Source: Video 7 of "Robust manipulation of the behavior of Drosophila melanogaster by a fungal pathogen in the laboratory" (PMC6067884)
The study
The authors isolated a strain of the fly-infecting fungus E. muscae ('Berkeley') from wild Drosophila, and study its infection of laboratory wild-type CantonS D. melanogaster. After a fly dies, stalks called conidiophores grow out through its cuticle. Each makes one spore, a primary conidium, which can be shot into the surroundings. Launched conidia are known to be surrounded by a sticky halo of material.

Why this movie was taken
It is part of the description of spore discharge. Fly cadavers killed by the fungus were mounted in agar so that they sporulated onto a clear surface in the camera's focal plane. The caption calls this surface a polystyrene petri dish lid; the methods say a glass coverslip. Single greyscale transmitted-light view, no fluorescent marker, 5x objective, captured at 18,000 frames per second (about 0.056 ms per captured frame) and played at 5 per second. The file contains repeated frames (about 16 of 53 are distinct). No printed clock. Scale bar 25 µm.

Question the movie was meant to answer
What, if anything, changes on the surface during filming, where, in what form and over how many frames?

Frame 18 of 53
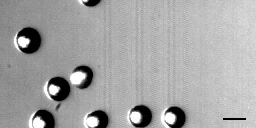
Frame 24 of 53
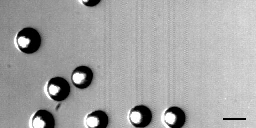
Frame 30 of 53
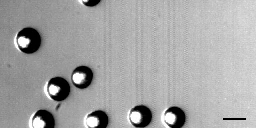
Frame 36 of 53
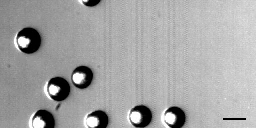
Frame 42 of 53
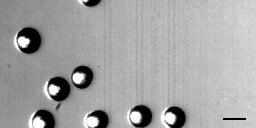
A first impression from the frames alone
Fresh landing lacks the bright outer crescent of the older deposits and is slightly narrower. Seen: the older deposits whose relevant edge is in view carry a bright crescent outside the dark disc. The new body never gains one in about 0.3 ms, and without it measures near the small end of their size range. Lighting direction explains which side the crescent is on, but not why one body lacks it. Inference: the halo may have a second, slower stage after capture, either wetting out into a low skirt around the spore or swelling by taking up water. The fresh spore may instead carry less fluid or sit in another orientation. The background does not describe a slow stage.

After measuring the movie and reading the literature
Fresh spore lacks bright edge of earlier spores
The one spore seen landing (1 of 1) lacks the thin bright edge found on all 6 measurable earlier spores, but one landing followed for 0.28 milliseconds cannot tell whether its sticky coat spreads later or this spore is simply different.

When E. muscae shoots a primary conidium it arrives with a coat of co-ejected material, the halo, thought to glue it down. The first reader noticed that the one spore landing in this movie lacks a bright crescent carried by earlier spores, and suggested that the halo spreads or swells later.

The test that would decide this cannot be made here: one landing is filmed, for six distinct pictures, about 0.28 ms. 

The missing crescent is real. Six of six measurable older deposits have saturated light outside the left rim; the one fresh body has none. In the upper-left sector, four old bodies have 7 to 15 bright pixels and the fresh one 0 of 31, in every picture.

The smaller size is mostly the same fact counted twice. With the crescent included the fresh body is 23 px wide and the others 25 to 28; the dark disc alone, 23.1 px, resembles two older ones at 22.5 and 23.2.

The body settles: most change is between its first two landed pictures, with a small remainder fading afterwards while old bodies stay still. That looks like impact relaxation (inference). Nothing heads towards a crescent.

Could lighting explain it? The crescent is one-sided, so oblique light must shape it, and an older spore sits 2 px away on nearly that side. I favoured shading, then tested it. In a simple shadow model the neighbour can darken the lower part of the missing crescent but hardly the upper part, at tilts gentle enough to leave another spore, F, with its strong crescent beside its own neighbour. Shading alone therefore fails, although light bent through the neighbour was not modelled.

What remains is an odd individual, tilted, uneven or carrying less coat, or a real later stage of spreading. For the first, the fresh outline is less round and its opposite fringe matches two of three usable old spores. For the second, all old spores have the crescent, and the paper shows a wide halo on a stained spore of unstated age. Cause and mechanism are untested.

Other movies do not decide. In Video 8, two of two arrivals on a wing end smaller, mildly against swelling, but surface and spore generation differ. Video 5 is too noisy.

The paper uses this landing to show that halo and spore arrive together; Fig 3D shows the missing crescent without comment. The review PMC8588673 covers halo origin and function; no spreading time course was found in the parts read. De Ruiter 2019 could not be read.

Verdict: a real difference in one spore, with slow spreading possible at about one in four. Filming isolated landings for seconds would settle it.

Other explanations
1. Slow second stage, the coat wetting outwards after 0.28 ms (about 30%). For: 6 of 6 old against 0 of 1 fresh; it covers all sectors; Fig 3E shows a halo about 40 um across (visual estimate), wider than these 23-28 um bodies. Against: one fresh body (a single odd one in seven would be the fresh one 1 time in 7); no trend in 6 pictures; right fringe matches; Fig 3E is stained and untimed. Untested: time course, liquid flow.
2. Neighbour B shades the oblique light (about 15%, perhaps jointly with variation). For: B lies at 207 deg with a 2.1 px gap and can block most of the fresh body's 175-215 deg sector for points near the glass. Against, a check: in a sphere-shadow model, tilts of 25 deg or less block at most 12% of its 140-175 deg sector, where the crescent is also missing; steeper tilts block more (up to 54%), but for points at glass level a tilt of 40 deg or more would block at least 79% of that sector in F, whose crescent is strong although E lies at 177 deg, 10.3 px away. Refraction through B is not modelled.
3. Swelling by water uptake (about 5%). Against: dark disc already in range; 2 of 2 arrivals in Video 8 end smaller (different surface; one rose slightly first).
4. Focus, compression or saturation artefact (about 5%). Against: right edges match in the same pictures and old bodies are stable. Saturation prevents measuring crescent brightness.

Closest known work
Nearest opened: PMC6067884 (source, passages), the same landing, reporting concurrent arrival of halo and spore. Left as new: only that 1 fresh body lacks the crescent seen in 6 of 6 old ones; a later stage is untested. PMC8588673 (opened, passages): review; halo attributed to co-ejected cytoplasm (Humber 1981) or rupture on impact (Eilenberg 1986), with cushioning, adhesion and moisture roles; no spreading time course found in what I read. PMC10765058 (opened, word search): conidia stick to petri dishes; no halo kinetics. PMC5417710 (opened, word search): sticky conidia only. PMC2528943 (not opened, abstract opening only): high-speed discharge. de Ruiter et al. 2019 (soft water cannon), cited in the review, was not found in the searchable set and not read; it may hold landing data.

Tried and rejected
Neighbour shading as the main cause: my first choice, demoted by a check (cannot clear the 140-175 deg sector at tilts that spare F); my earlier remark that no other deposit has a close left neighbour was wrong, since F has E 10.3 px away. Focus difference: not supported, fringe matches A and F but not E. Smaller spore: not supported, dark disc in range though at the small end. Crescent growing during the film: none in 6 pictures. Overlapping spore D in Fig 3D as a control: it is the next panel's top spore. Video 5 area series: noisy and merging.

